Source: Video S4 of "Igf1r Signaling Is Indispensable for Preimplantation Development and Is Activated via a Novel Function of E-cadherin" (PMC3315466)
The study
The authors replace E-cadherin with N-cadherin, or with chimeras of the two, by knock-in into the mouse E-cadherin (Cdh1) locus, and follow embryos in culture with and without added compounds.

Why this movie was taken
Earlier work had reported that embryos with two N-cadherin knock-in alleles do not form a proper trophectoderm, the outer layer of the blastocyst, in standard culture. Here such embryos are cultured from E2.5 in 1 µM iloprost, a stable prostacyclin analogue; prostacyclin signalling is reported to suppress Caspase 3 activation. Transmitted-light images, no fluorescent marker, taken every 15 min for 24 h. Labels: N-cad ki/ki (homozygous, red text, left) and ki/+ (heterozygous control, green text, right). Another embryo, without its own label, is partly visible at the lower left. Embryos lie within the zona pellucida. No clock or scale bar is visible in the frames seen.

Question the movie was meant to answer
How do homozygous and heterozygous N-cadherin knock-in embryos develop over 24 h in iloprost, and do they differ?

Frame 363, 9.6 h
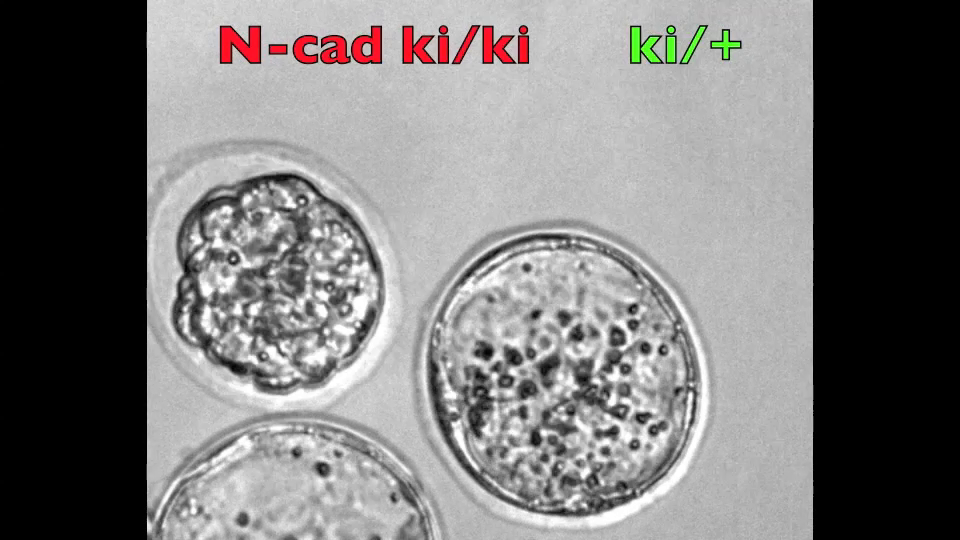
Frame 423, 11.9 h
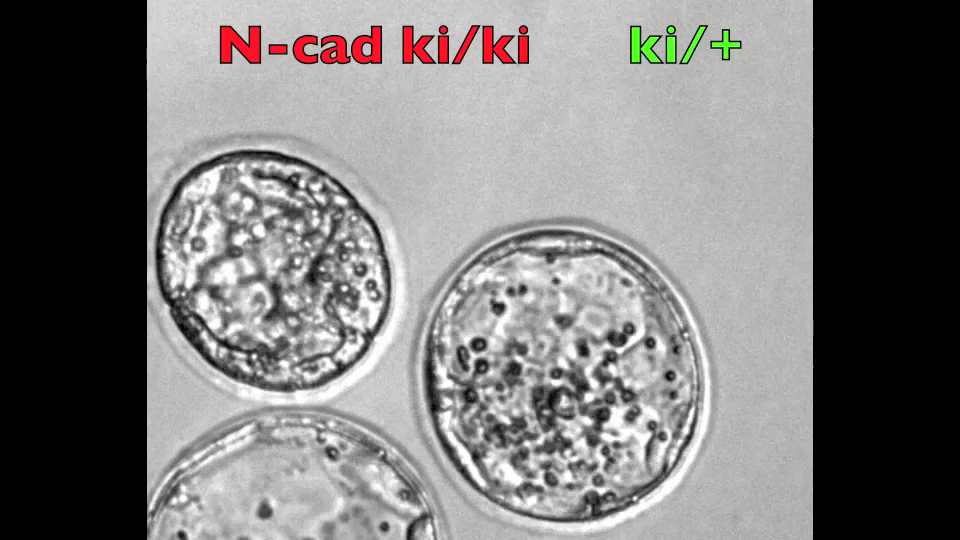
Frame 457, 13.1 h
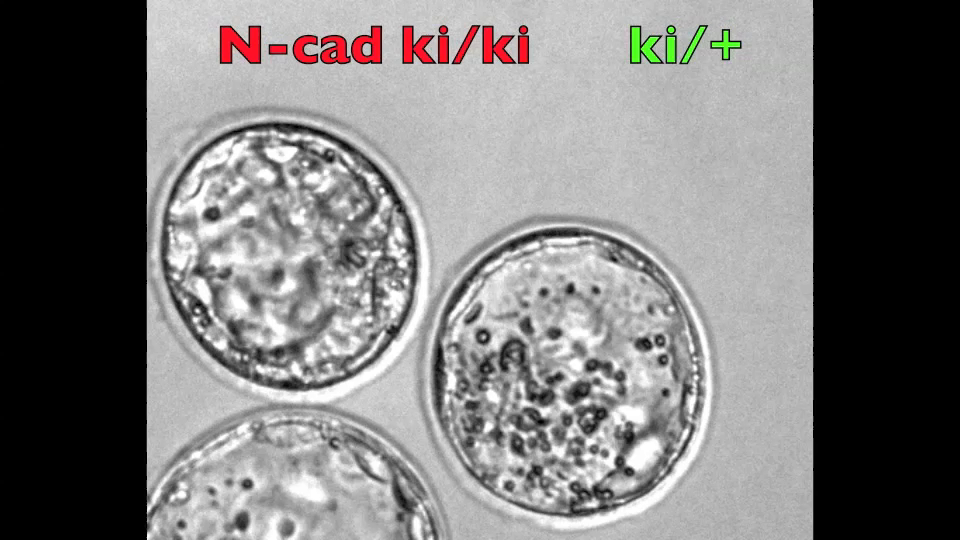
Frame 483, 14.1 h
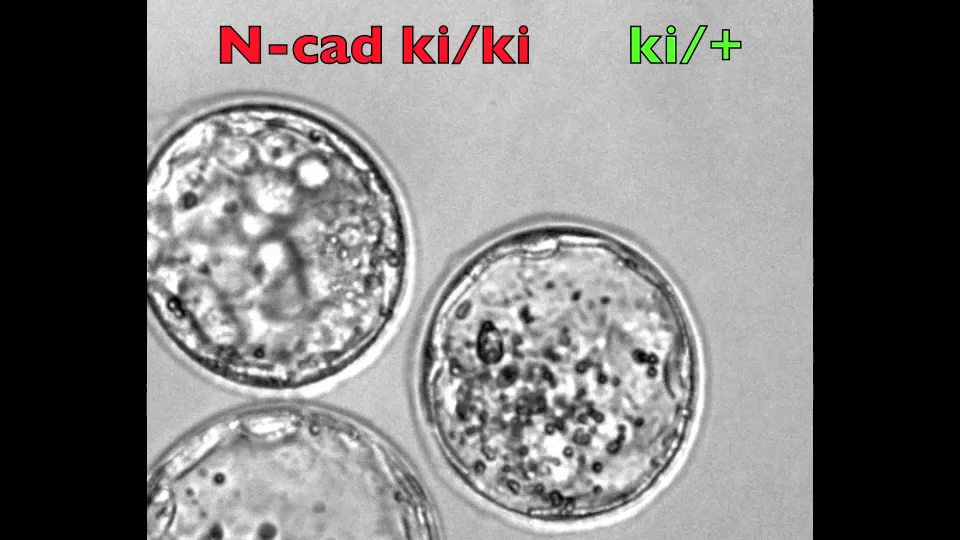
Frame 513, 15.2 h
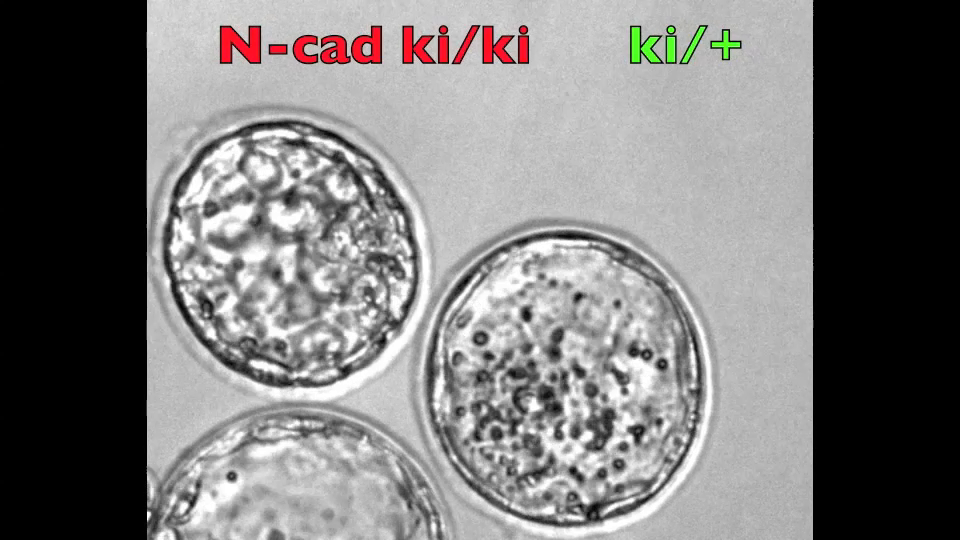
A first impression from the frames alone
Recovery after leaks changes in opposite directions: the homozygote refills well early and poorly late, the control refills better late. After its first collapse (9.4 h) the homozygote refills in about 2.5 h and then overshoots, while the heterozygote's first refill took about 4 h. After the later losses (15.0, 19.4, 21.8 h) the homozygote no longer regains its earlier peak. The heterozygote re-expands past its old size after 12.1 and 18.2 h. An epithelium that could never seal or pump well would not do this. The homozygote's epithelium starts competent and seems to lose competence. Possible causes are decay of residual maternal E-cadherin, accumulating imperfect repairs, fading iloprost action or fewer pumping cells. A stage difference between the embryos is an alternative.

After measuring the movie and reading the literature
Mutant mouse blastocyst stops regaining its size late
One mouse embryo carrying N-cadherin in place of E-cadherin refilled its fluid cavity fully after early leaks but not after its last three, while its neighbour mostly refilled better with age; a related mutant showed a similar dip and then recovered, so lasting loss of ability is not shown.

A mouse blastocyst inflates by pumping fluid through its outer layer, and it often leaks and refills. The reader proposed that an N-cadherin homozygote begins competent and loses this ability while its heterozygous neighbour improves. This rests on one embryo of each kind. The tests needed for cause, a leak tracer, staining and cavity-aligned embryos, cannot be run here.

I traced both embryos through 130 distinct images. The Methods give 15 minutes for 24 hours, which would be about 97 images, so I count images rather than hours.

The homozygote had six losses: the first three were regained and the last three were not. After its 42% collapse it recovered in 14 images and grew from 252 to 279 pixels. Contrary to the reader, it also regained 279 after the second-named loss. It ends at 250 pixels with a knobbly surface and a lobe on the inner-cell-mass side. The control regained seven of nine losses, reaching 348 pixels, but not its last two, and it ends in a fresh collapse.

In a fixed eight-image window after each uninterrupted loss, the homozygote filled at 0.235, 0.118, 0.261 and 0.074 million cubic pixels per image. Two of three later refills are slow; one matches the first. This overturns my earlier view that pumping stays intact, which used hand-chosen windows. Its sliding rate falls to about zero after the peak. Control windows rise, 0.068 to 0.236, with a less reliable 0.604. The opposite trends are therefore largely real in this pair.

The control's slow start is probably stage: it already has a cavity in the first frame, whereas the mutant's appears near image 25.

Lasting loss is unproven. The NcEc mutant in iloprost slid from 313 to 278 pixels, collapsed to 237, then reached 321 with faster filling, before falling again. NcEc embryos in Igf1 and insulin also re-expanded late. So 0 of 3 testable mutants show lasting decline, but none is N-cadherin homozygous; the only other one opened has 54 images. Leak, pump, cell number, maternal E-cadherin and drug fading cannot be separated.

The paper reports rescue and, for EcNc, a fragile pulsing layer. Fig S4A shows a knobbly N-cadherin embryo in iloprost, and Fig S5C a treated wild-type embryo with rounded outer cells. Figs 2, 4 and 5 contain no refill curves. Refilling tied to trophectoderm cell number and recovery lost after longer p38 inhibition are published. What remains new is a measured series in one embryo.

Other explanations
1. Lasting loss of competence in N-cad ki/ki (about 30%). FOR: last 3 of 6 losses unrecovered, sliding rate falls to about zero, rounded outer cells. Fig S5C shows a wild-type embryo given iloprost plus staurosporine with a cavity and similarly rounded outer cells, so rounding with death suppressed is possible; resemblance only. AGAINST: one late refill at full rate; 0 of 3 testable other mutants.
2. Stage difference explains the slow first refill of the control (about 70% for that part only). FOR: the control has a cavity at the start, the homozygote's appears about image 25; control filling over images 66-73 was 0.264, like the homozygote's 0.264 over 54-68, though these windows were chosen by eye. AGAINST: the control's cavitation time is unseen; stage does not readily explain the homozygote's late fall.
3. Falling leak threshold (about 15%). FOR: homozygote losses start at 278, 278, 269, 255 px. AGAINST: both S3 embryos show temporary falls and recover.
4. Pump decline alone (about 15%, overlaps 1). FOR: 2 of 3 later refills slow. AGAINST: 0.261 after the 33% collapse.
5. Artefact (under 5%): changes are visible by eye.
The zona is not the limit late: a gap is visible.

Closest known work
Nearest opened: PMC6334947 (passages), thawed human blastocysts: faster initial expansion goes with more trophectoderm cells; repeated contractions and small maximum area with few. Same measure; species and cause differ.
PMC3617173 (passages): mouse blastocysts under p38 inhibition resume expansion after 12 h but cannot re-expand after 24 h, with more junction permeability and apoptosis. Similar early/late contrast, by drug duration.
PMC3162003 (passages): Src-family kinases control trophectoderm junction permeability; no collapse series in passages read.
PMC3315466 (source, figures and passages): rescue and fragile pulsing layer stated, no refill rates found.
Abstract only: PMC11247853, PMC10546075 (collapse and poorer human outcome).
Left as new: a measured sequence of losses and refills in one iloprost-treated N-cad ki/ki embryo.

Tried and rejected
My own claim that pumping is intact and only holding fails: based on hand-chosen windows, rejected by the fixed-window test, 1 of 3 later refills at full rate. Falling leak threshold as mutant-specific: weakened by a temporary fall in the S3 control. Mutant simply leaks more often: 6 versus 9 losses. Reader's failure to regain peak after 15.0 h: false for that loss. Control rate at images 105-112 (1.045): cropping artefact. First trace cut by the label mask, redone. Igf1 NcEc trace jumped between embryos, restarted; one frame there still mis-traced. Texture mask not used. Hour-based rates dropped because the image count disagrees with 24 h.

